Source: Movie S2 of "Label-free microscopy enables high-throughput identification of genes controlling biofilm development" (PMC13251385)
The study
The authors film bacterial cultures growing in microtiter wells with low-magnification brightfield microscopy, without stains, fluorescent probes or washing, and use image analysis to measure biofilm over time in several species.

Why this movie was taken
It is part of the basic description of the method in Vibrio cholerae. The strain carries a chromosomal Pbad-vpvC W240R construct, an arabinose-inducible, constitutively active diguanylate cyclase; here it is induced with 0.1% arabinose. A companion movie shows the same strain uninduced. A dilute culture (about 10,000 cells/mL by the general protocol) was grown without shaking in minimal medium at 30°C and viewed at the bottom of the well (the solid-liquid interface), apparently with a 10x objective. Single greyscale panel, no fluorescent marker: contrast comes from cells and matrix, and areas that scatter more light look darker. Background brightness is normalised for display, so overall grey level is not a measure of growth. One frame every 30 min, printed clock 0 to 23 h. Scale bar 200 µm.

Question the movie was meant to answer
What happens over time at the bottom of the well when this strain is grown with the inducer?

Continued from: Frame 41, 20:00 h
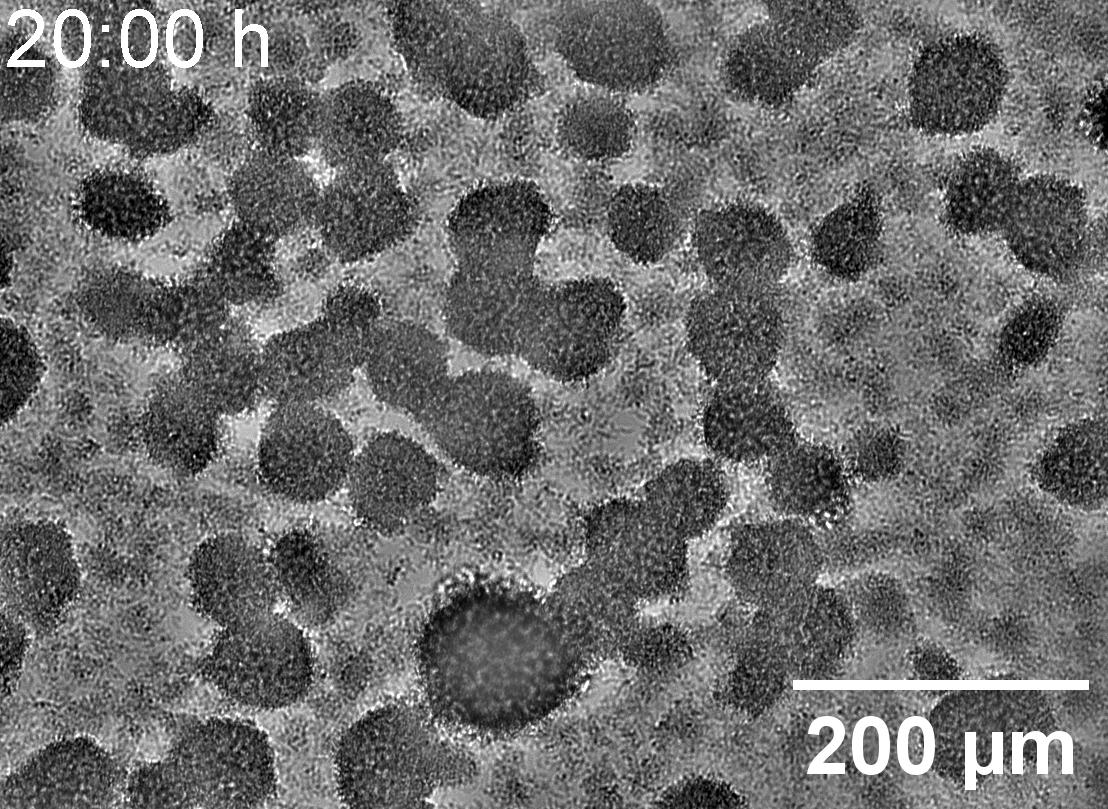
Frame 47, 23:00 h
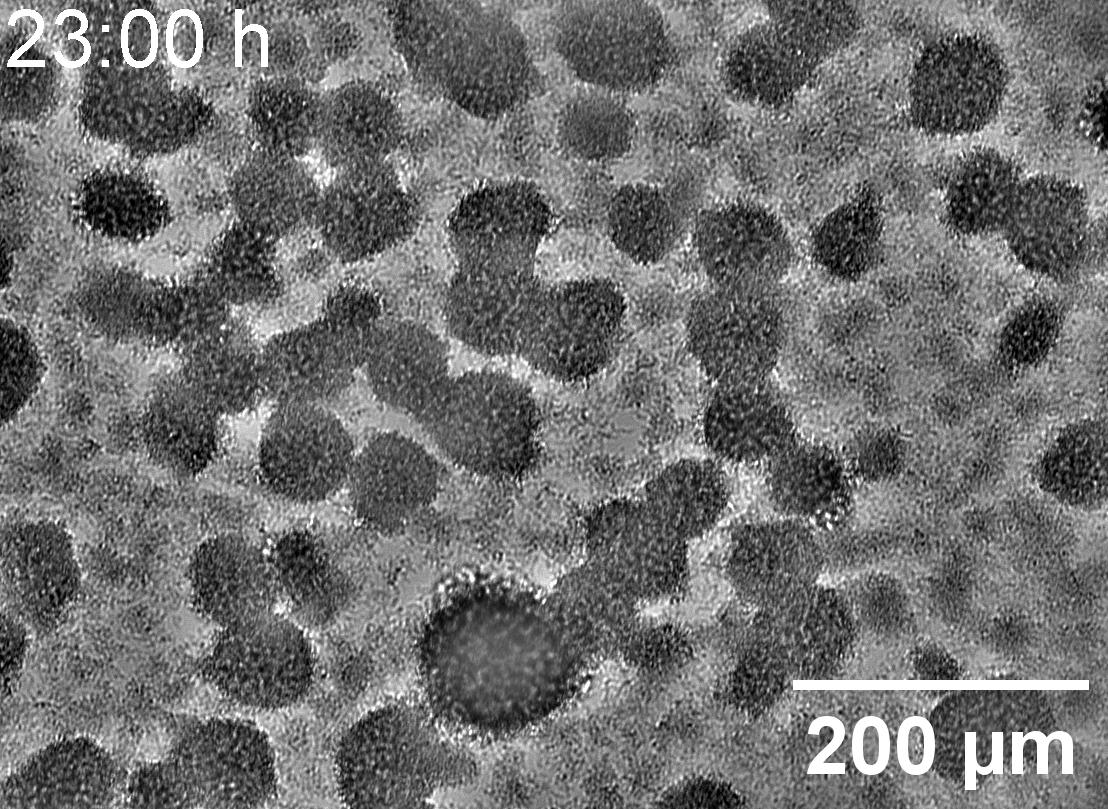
The biofilm remains a stationary community of attached colonies, with almost no change over these last three hours. Isolated colonies, joined chains and the largest cluster kept their outlines, and even narrow gaps between neighbours stayed open, so net expansion has stopped. The darker, smoother interiors that developed before about 20:30 also persisted to the end, with only slight flicker between frames. They therefore reflect a lasting change inside the colonies, possibly denser or thicker packing, rather than a momentary focus effect.

No colony detached, eroded or hollowed out, extending the plateau to about six hours. If nutrients or oxygen have run out, as proposed, the matrix is holding the colonies through conditions that in other work promote dispersal (PMC7768729). That is what a cyclase that keeps making cyclic di-GMP should do by sustaining matrix production and opposing release. The uninduced companion movie supports this reading: its colonies reach a similar size but shrink from 12:30 until that movie ends at 20 h. One field of each condition, with far fewer founders in the uninduced one, is limited evidence, and stable outlines could still hide single-cell exchange or changes in height.

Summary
In *Vibrio cholerae*, cyclic di-GMP promotes matrix production and lowers motility, so daughters stay beside an attached founder. Here an induced cyclase keeps that signal on, and the surface community grew and then persisted. At 0 h about twenty scattered founder cells were attached. Occupied sites doubled or more by 3 h, and by 4:30 growth in place dominated. One aggregate, present by 0.5 h, became the largest cluster. Colonies grew to 25-35 µm by 7:30, roughly one doubling per hour, while a second wave of single cells and ready-made aggregates settled from about 5:00-5:30. By 9:30-11:00 colonies had become compact and rounded, about 54 µm across at 11:00, and were joining by expanding into each other. Spreading slowed for isolated and crowded colonies alike after about 11:30, probably through a shared nutrient or oxygen limit. Colonies reached about 66 µm by 17:00 and barely widened afterwards, though their interiors became darker and smoother between about 18:00 and 20:30 and stayed so. None visibly detached or hollowed out.

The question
With inducer, attached founders build compact colonies that widen, meet, stop spreading and remain to the end, without visible net dispersal. The movie answers this descriptive question clearly: 0:00-4:30 shows founding and retention of daughters, 4:30-11:00 rapid colony growth and first contacts, 11:00-17:00 further joining and slowing, and 17:00-23:00 persistence. The uninduced companion helps with why. Its colonies also retain daughters and reach a similar size, but from 12:30 they shrink, a large one from about 57 to 30 µm by 20 h. So the inducer is not needed for early retention or compact form; what goes with it is persistence, and many more attached founders, though seeding may differ. This fits sustained cyclic di-GMP blocking dispersal. Matrix, cyclic di-GMP and height were not measured, each condition is one field, and balanced exchange of single cells could go unseen.

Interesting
1. Second-wave cells spread between colonies from about 5:00-5:30 and mostly formed hazy patches rather than large colonies, though a few early ones became rounded colonies about 30 µm wide. The patches held their places to 23 h, whereas in the uninduced movie the loose surface layer lost its pattern by about 14:00 as the liquid became dense. Late arrival probably limits their size, while cyclic di-GMP may hold them. The difference is clear; its cause is uncertain. Test with a cyclic di-GMP reporter and by adding fluorescent cells at different times into fresh or spent medium.

2. Some small colonies stayed darker than wider neighbours from 11:00 to 23:00. Several of the darkest can be traced to clusters that landed ready-made between 5:00 and 7:00, so starting as an aggregate probably makes a colony taller or denser for its width; at least one dark colony began as an early founder, so this is not the only route. Good confidence in the origin, low in height. Test with confocal stacks and matrix staining.

3. Joined colonies kept distinct lobes for hours, suggesting little mixing and perhaps lasting clonal territories. Moderate confidence for form, low for lineage. Test by mixing two fluorescently labelled versions of the strain, with and without matrix proteins such as RbmA.

4. Colonies darkened by about a fifth and lost a third of their speckle at 18:00-20:30, after spreading had ended, while the surface between them did not. They may be filling in or thickening, or starved cells may change optically. Good confidence in the change, low in its cause. Test with confocal height and cell-density measurements across these hours.

